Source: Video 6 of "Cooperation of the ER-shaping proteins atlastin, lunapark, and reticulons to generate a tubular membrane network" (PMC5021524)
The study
The authors use live imaging of stable human cell lines and Xenopus egg extracts to ask how three kinds of ER membrane protein, the atlastins (membrane-fusing GTPases), the reticulons (proteins that stabilize curved membrane) and lunapark, act on ER shape. They raise, remove or block each one.

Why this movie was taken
It belongs to the tests of extra reticulon. Living U2OS cells carry GFP-calreticulin, a marker of the ER lumen made from its own promoter, and also stably overexpress mCherry-tagged Rtn4a, a reticulon in the ER membrane. Expression level can differ between cells. The two panels show the same field in greyscale: calreticulin left, Rtn4a right. Spinning disk confocal at 37 °C, one image every 0.4 s for about 4 s by the caption (the file has 9 frames), played at real speed. No clock or scale bar; each panel is 87 × 66 µm.

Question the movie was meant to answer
What form does the ER take in living cells with extra Rtn4a, how does it move over a few seconds, and how do the two markers compare?

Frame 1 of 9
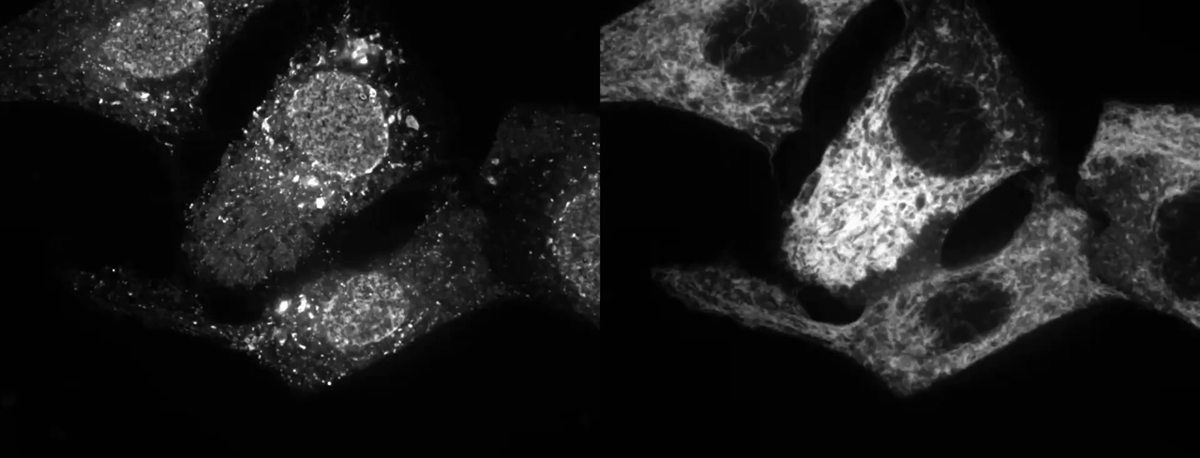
The ER is one continuous membrane system comprising the nuclear envelope, sheets and a tubule network. Reticulons wedge into the membrane and stabilize the high curvature of tubules and sheet edges, atlastins fuse tubules into junctions, and lunapark localizes to those junctions. Calreticulin, a soluble chaperone, normally fills the lumen throughout; in U2OS cells tagged the same way it traces a tubular network (PMC6742417). The experiment asks what happens when extra Rtn4a pushes this balance toward curvature.

In these cells the two markers already disagree. Rtn4a fills the cytoplasm with a dense mesh of short, curved and filament-like elements, resolved best in the thinner edge of the upper cell. Most calreticulin sits instead in puncta and larger bright bodies, many near the nucleus. The larger bodies tend to occupy holes in the Rtn4a mesh: the one below the central nucleus fills an oval opening where Rtn4a is about half as bright as in the surrounding membrane. Only a weak, grainy calreticulin haze shares the dense mesh's territory, border and some of its slits; it may be a little lumenal protein inside these membranes, or bleed-through. Calreticulin also marks a nuclear rim and a speckled signal across the nucleus, where Rtn4a is largely absent, as expected if reticulons avoid the flat nuclear envelope.

Rtn4a level varies between cells and within the central cell. Probably the Rtn4a-rich membranes are too narrow to hold much lumen, leaving cargo in wider pockets. One frame cannot show whether those pockets connect to the network or are separate fragments.

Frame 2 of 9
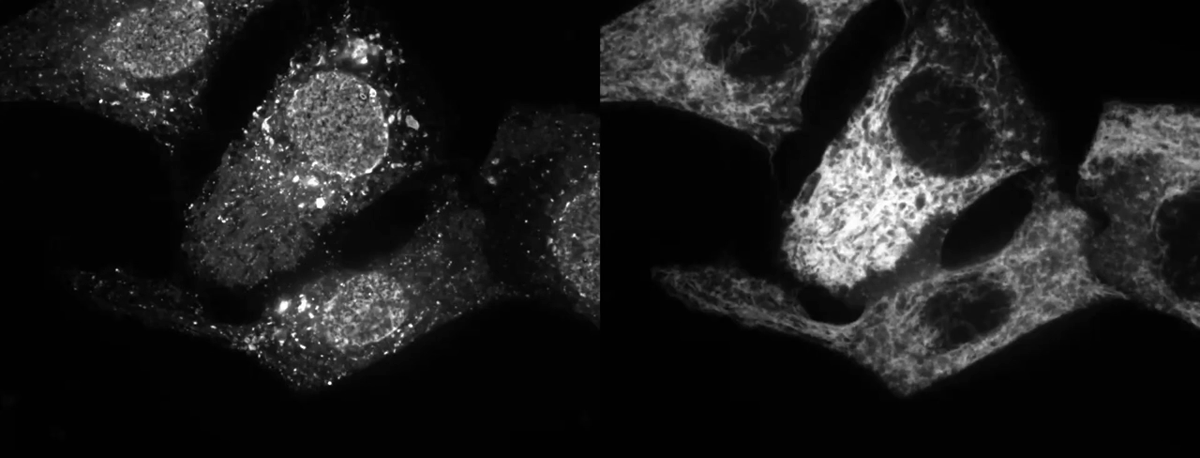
Over 0.4 s the Rtn4a-rich ER keeps its overall layout while its fine strands shift locally. In the brightest part of the central cell, the mesh still surrounds the same larger gaps, and its ragged border with the dim neighbouring cytoplasm stays in place. At least one of those gaps, the oval one below the nucleus, is filled by a bright calreticulin body; others may hold mitochondria or vesicles. In the cell below, short strands and small patches beside and below the nucleus change shape and brightness. Membrane jostling, or strands slipping in and out of the optical section, could explain this; I cannot identify a clear fusion or breakage event.

The larger calreticulin bodies and most traceable puncta barely move, typically by less than 0.1 µm, and calreticulin still does not fill the Rtn4a mesh. The mismatch is therefore not a momentary lag between the channels. Holding position fits either lumenal pockets anchored within the network or detached, tethered compartments, so their continuity with the mesh remains open.

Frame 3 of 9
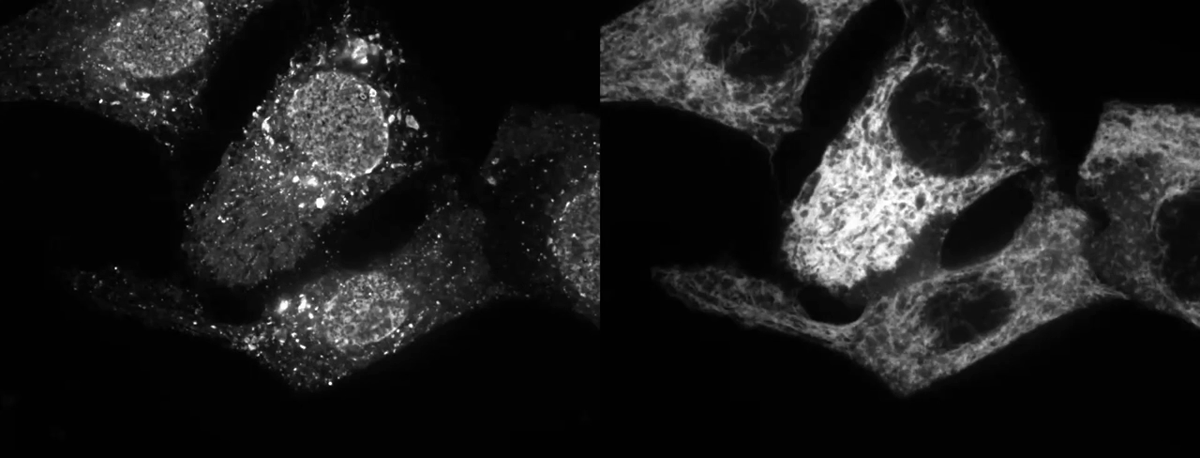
The Rtn4a-rich ER keeps remodelling on a scale of about a micrometre while its large-scale arrangement holds. At the corner of the right-hand cell, the membrane strand that separated two small round gaps is no longer distinct, and the gaps now read as one elongated opening. The strand may have slid aside, detached or left the optical section; one interval cannot say which. In the neighbouring lower cell, the mesh between nucleus and cell edge reshuffles its short strands and gaps, whereas the longer strand and fork beside the right-hand nucleus persist. Extra Rtn4a has therefore not frozen the membranes, although some elements are steadier, perhaps because they are attached to the cytoskeleton or nuclear envelope.

Calreticulin's larger bodies and most of its puncta again stay put, with no lumenal signal spreading into the shifting mesh. Membrane motion without visible cargo redistribution fits lumen too narrow to admit much calreticulin, but does not show whether the puncta are disconnected.

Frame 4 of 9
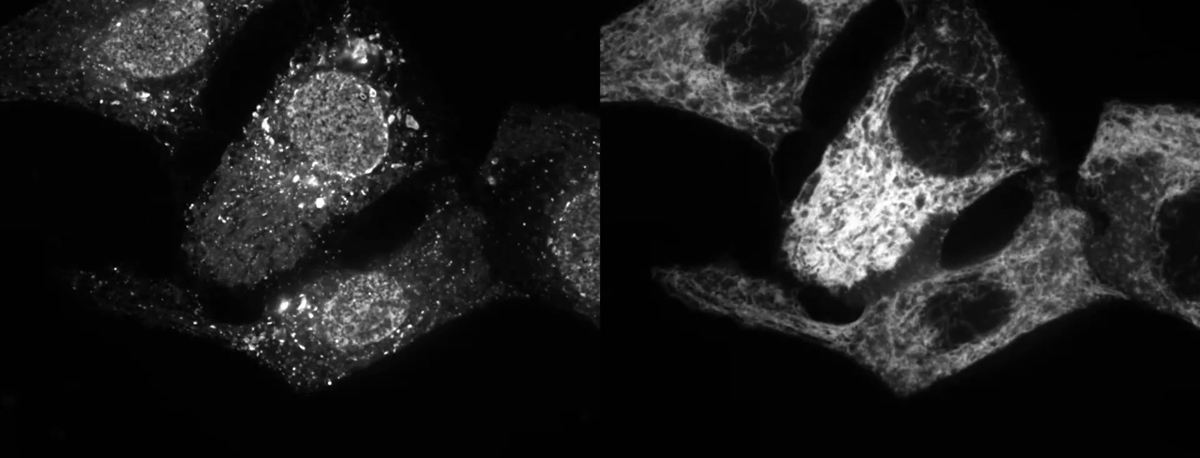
The Rtn4a-rich ER again remodels locally within a stable framework, now most clearly in the thin lower margin of the upper-left cell. Short strands toward that cell's pointed corner shift, so slit-like openings between them become more distinct, and a rounded gap along the margin looks clearer. The brighter strands running toward the corner persist. Probably the finer elements are sliding or bending between steadier attachment points, although a small change in height could also sharpen a gap, and I see no definite fusion or severing.

From the same corner, Rtn4a continues into a hair-thin cell process pointing toward the central cell. It barely moves, and probably holds one or a few ER tubules, since so little space is available. The elongated gap and its small round neighbour at the central cell's edge also persist, consistent with organelles excluding ER there.

Calreticulin's larger bodies and most puncta remain in place, without spreading into the mesh, so their continuity with it is still unresolved.

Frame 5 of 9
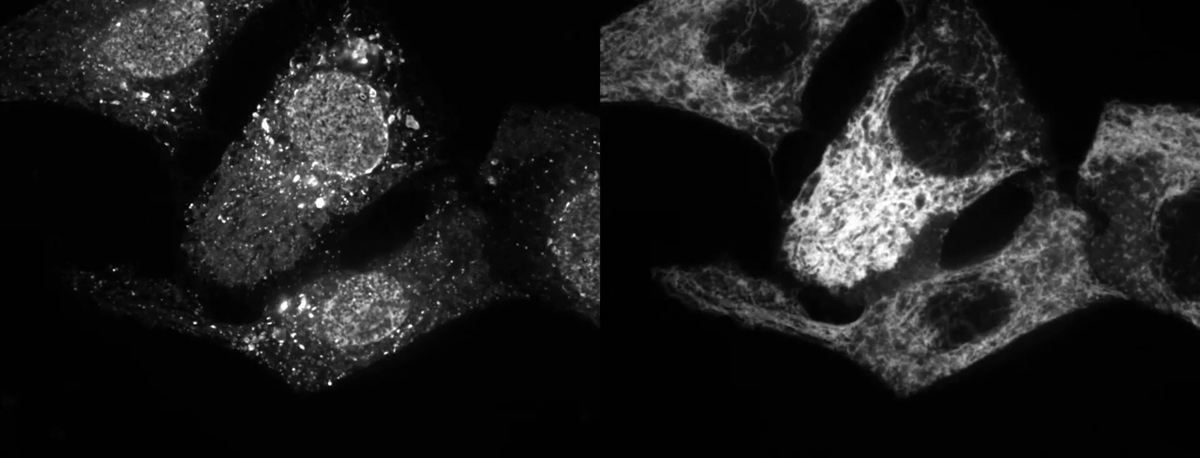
The densest Rtn4a-rich ER, in the central cell, is also restless. Narrow slits between its strands lengthen, blur or shift slightly, most clearly in the middle of the mass, where a few short oblique slits now stand out more. The larger openings and the paired curved slits near the cell's rounded end hold their position. At the right-hand cell's corner, a faint strand again divides the opening that had seemed to merge two frames ago, so that change was probably a strand wavering or leaving focus. Crowded membranes therefore still jostle, within the space left by neighbouring strands and organelles. Thermal bending and motor-driven tugging are both plausible causes. The packing is too tight to follow single tubules, so these changes cannot be scored as fusion or severing.

The mass neither spreads into the dim cytoplasm beside it nor retracts, so its reorganization is local. The calreticulin haze stays weak and grainy across this region. It is brighter here than over the Rtn4a-poorer upper-left and right-hand cells, so some lumenal protein may scale with Rtn4a membrane, or some signal may bleed through; the bright calreticulin is still in bodies and puncta. That fits narrow lumens with wider pockets but does not prove them.

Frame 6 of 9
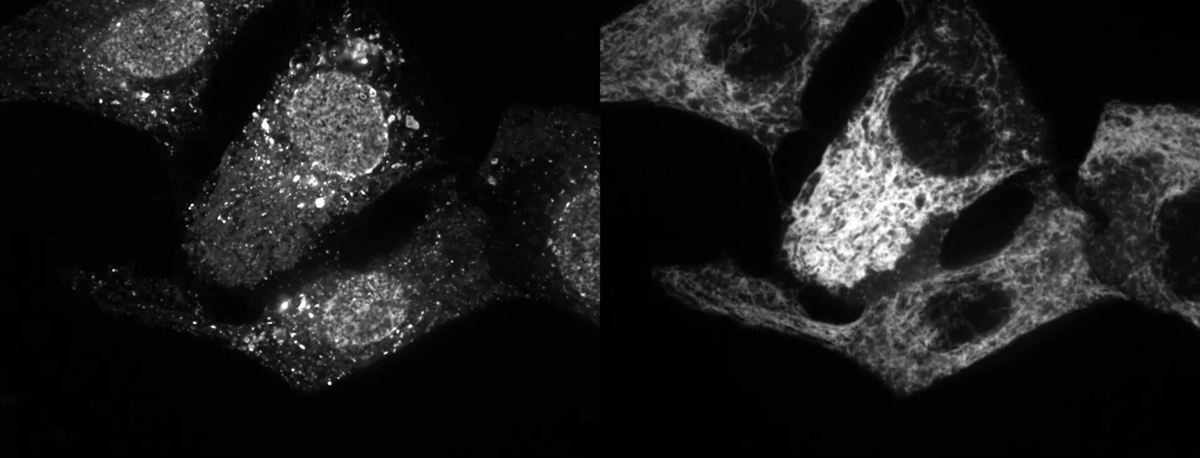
The Rtn4a-rich ER keeps its architecture, and only its fine elements shift. The lower cell's narrow arm shows how cell shape organizes this membrane. There, strands run nearly parallel to the arm's long axis, then give way to a more irregular mesh where the cell widens toward its nucleus. Over this interval the long strands persist, while the thin slits between them blur or change outline. The strands probably follow microtubules bundled along the arm, as ER commonly does in other cells, although confinement alone could also align them.

In the central cell's dense mass, the larger gaps and paired curved slits persist, and its ragged border still does not advance. Faint specks are slightly easier to see in the dim cytoplasm beside it, but a slow focus drift could explain that, so I would not call it new ER.

Calreticulin puncta and larger bodies hold their places, but two bodies are slowly shrinking in the section. The bright core beside the lower nucleus has gone from about 2.2 to 1.3 µm² since the first frame, and one below the central nucleus shrinks similarly, while the body next to each hardly changes. Tilting or sinking out of focus is likelier than emptying, because no aligned strand or nearby mesh visibly fills.

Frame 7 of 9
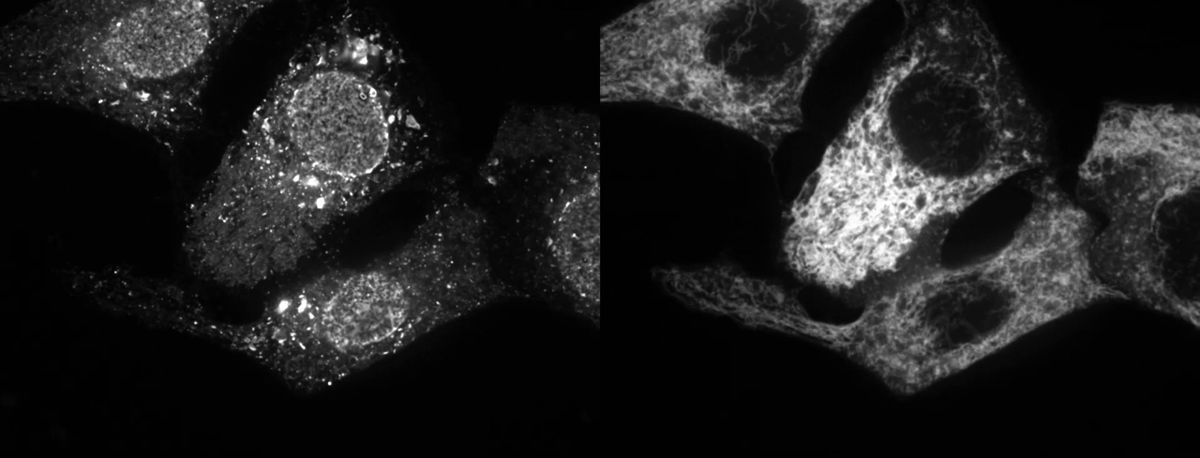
Both markers now return toward the arrangement of the first frame, so this picture probably belongs about 1.2 s before frame 1 and does not follow frame 6. Fine Rtn4a strands in every cell match frame 1 better than the preceding frame, and calreticulin puncta shift back together. A real ER could not retrace so many independent fluctuations in 0.4 s.

The calreticulin bodies below the central nucleus and beside the lower one look larger and rounder here than in frame 6. Read in the likely true order, they did not swell: they start large and shrink slowly in the section over the following seconds, probably by tilting or shifting in depth. None visibly empties into the mesh, leaving the question of connection open.

What survives the jump is the stable part of the system. The dense Rtn4a mass keeps its edge openings, paired curved slits and ragged border, so these structures last for seconds while the slits between fine strands do not. Thin, curved Rtn4a strands also persist across the upper-left cell's otherwise dark nucleus. They are probably ER tubules passing above or below it, or membrane folded into the nuclear envelope; one optical plane cannot distinguish these.

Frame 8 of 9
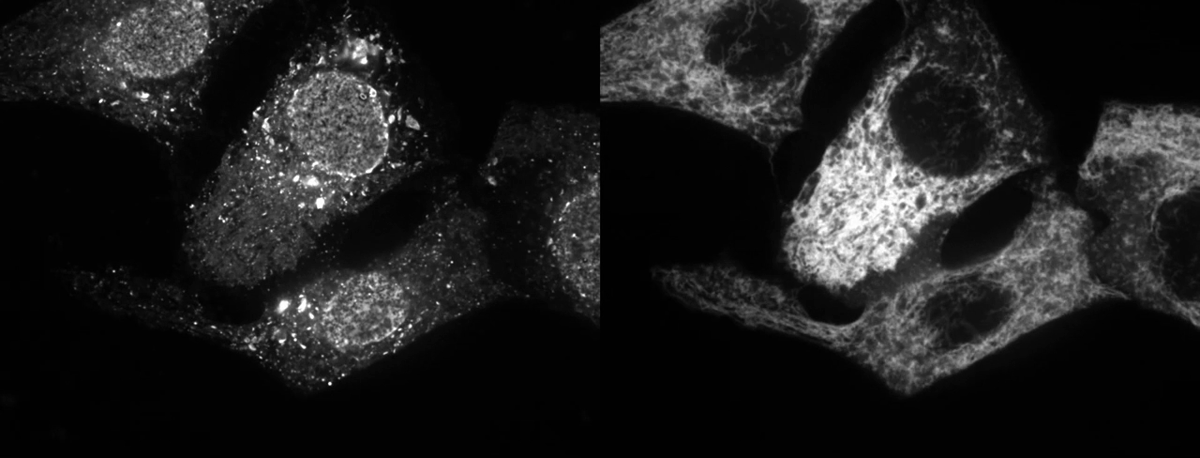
The Rtn4a mesh again jostles by an ordinary amount while the calreticulin compartments stay put. This picture does follow the last one, and both still resemble the first frame, so it too probably belongs before frame 1, by about 0.8 s. Fine Rtn4a strands change as much over this interval as over earlier ones, with the dense mass's border and larger openings unmoved.

The calreticulin bodies below the central nucleus and beside the lower one keep their positions and nearly their outlines, which fits compartments held in place. Puncta typically move less than 0.1 µm, and a short chain of them in the Rtn4a-rich region keeps its arrangement. Vesicles on motors, often moving near 1 µm/s in other cells, would have gone about 0.4 µm.

The faint, grainy calreticulin haze still ends at the same ragged border as the dense Rtn4a mass, with dim slits inside it. Probably a little lumenal protein occupies these narrow membranes while most sits in the wider pockets, although bleed-through could contribute. Shared territory does not prove that the bright pockets connect to the mesh.

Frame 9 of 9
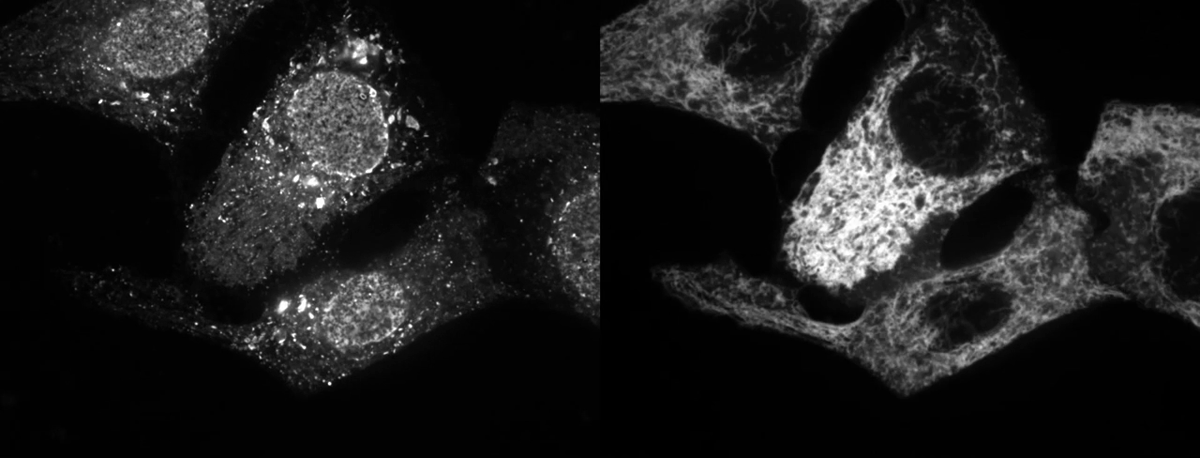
The two markers are no longer shown at the same moment. The Rtn4a image continues from frame 6, whereas the calreticulin image continues from frame 8 and belongs just before frame 1. They are probably almost 3 s apart, so this frame cannot compare fine positions between markers, and the large apparent jump in Rtn4a since the last picture is not one 0.4 s movement.

Set beside frame 6, the Rtn4a-rich ER changes by an ordinary amount. Along the upper-left cell's lower margin, one gap gains a clearer curved strand along its edge and thin strands shift across its larger neighbour. The branched strand near the corner, the strands across the nucleus and the hair-thin process persist. Strands look crisper in several cells at once, so slow focus drift probably contributes, and I cannot score fusion or severing. Calreticulin's main bodies and most puncta keep their places relative to frame 8.

Over these few seconds, then, extra Rtn4a accompanies a crowded, curved and still mobile ER, with lumenal cargo mostly concentrated in pockets that often sit in holes of the mesh. Narrowed lumens, with calreticulin displaced into wider pockets, probably explain this. Whether those pockets are cut off would need photobleaching or electron microscopy, and the link to Rtn4a needs control cells.

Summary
Reticulons stabilize curved ER membrane, while soluble calreticulin occupies the lumen. With extra Rtn4a, the two markers differed from the first frame. Rtn4a filled the cytoplasm with a crowded mesh of short, curved strands, while calreticulin concentrated in puncta, larger bodies near nuclei and the nuclear region. The larger bodies tended to sit in holes of the Rtn4a mesh. A faint calreticulin haze shared the dense Rtn4a mass's border and slits.

The file does not play in order. Frames 1 to 6 run continuously for 2.0 s, frames 7 and 8 belong before frame 1, and in frame 9 the Rtn4a image follows frame 6 while the calreticulin image precedes frame 1. Reordered, the Rtn4a images span about 3.6 s, with one probably missing. In that order the fine Rtn4a strands changed steadily with no sudden event. A gap in the right-hand cell looked undivided at 0.8 to 1.2 s, then a faint strand divided it again by 1.6 s. Strands along the lower cell's arm, the thin process and the ragged Rtn4a border persisted. Two calreticulin bodies shrank gradually in the section while keeping their places, and none visibly emptied into the mesh. Slow focus drift probably contributed to this and to the sharpening strands. The membranes were mobile locally and stable overall.

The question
The movie answers this partly. All nine frames show an ER rich in curved, strand-like Rtn4a membrane instead of an open network evenly filled by calreticulin. Frames 1 to 6 show local jostling without large-scale reorganization. Calreticulin puncta that could be followed throughout moved only about 0.13 µm net in 3.2 s, and one in ten moved more than 0.36 µm. The markers share territory but differ strongly in fine distribution. Narrow tubules that exclude most lumenal protein could explain this, as could fragmentation into separate compartments. In other work, U2OS cells with calreticulin tagged the same way show a tubular network, and extra Rtn4a in another cell line separates lumenal protein from Rtn4a and steadies its sites (PMC6742417). Excess fly reticulon instead gathers lumenal marker into puncta and, in fly muscle, stops its exchange along the ER (PMC6876568). Without control cells, recovery after bleaching or finer resolution, this movie establishes neither continuity nor Rtn4a as the cause, and no fusion or severing event is certain.

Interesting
1. Bright calreticulin bodies fill holes in the Rtn4a mesh. Across eight large bodies, Rtn4a was typically about two thirds as bright as around them, and about half in the clearest case, below the central nucleus. They may be wide ER from which curved-membrane Rtn4a is excluded, or separate organelles the mesh surrounds. The pattern is clear, the cause is not. Membrane outlines, a second lumenal marker and graded Rtn4a expression would test this.

2. Large calreticulin bodies stay near nuclei. They could be swollen ER, lysosomes receiving ER by autophagy, or protein aggregates. Their low mobility is well supported over these seconds, but their identity is unknown. Lysosome and autophagy markers, bleaching and correlative electron microscopy would distinguish these.

3. Thin Rtn4a strands cross the otherwise dark nuclei, most clearly in the upper-left cell, and several persist. They may be tubules above or below the nucleus, or nuclear envelope folds containing Rtn4a. I am confident they persist, but not about their depth. Three-dimensional imaging with a lamin marker would resolve this.

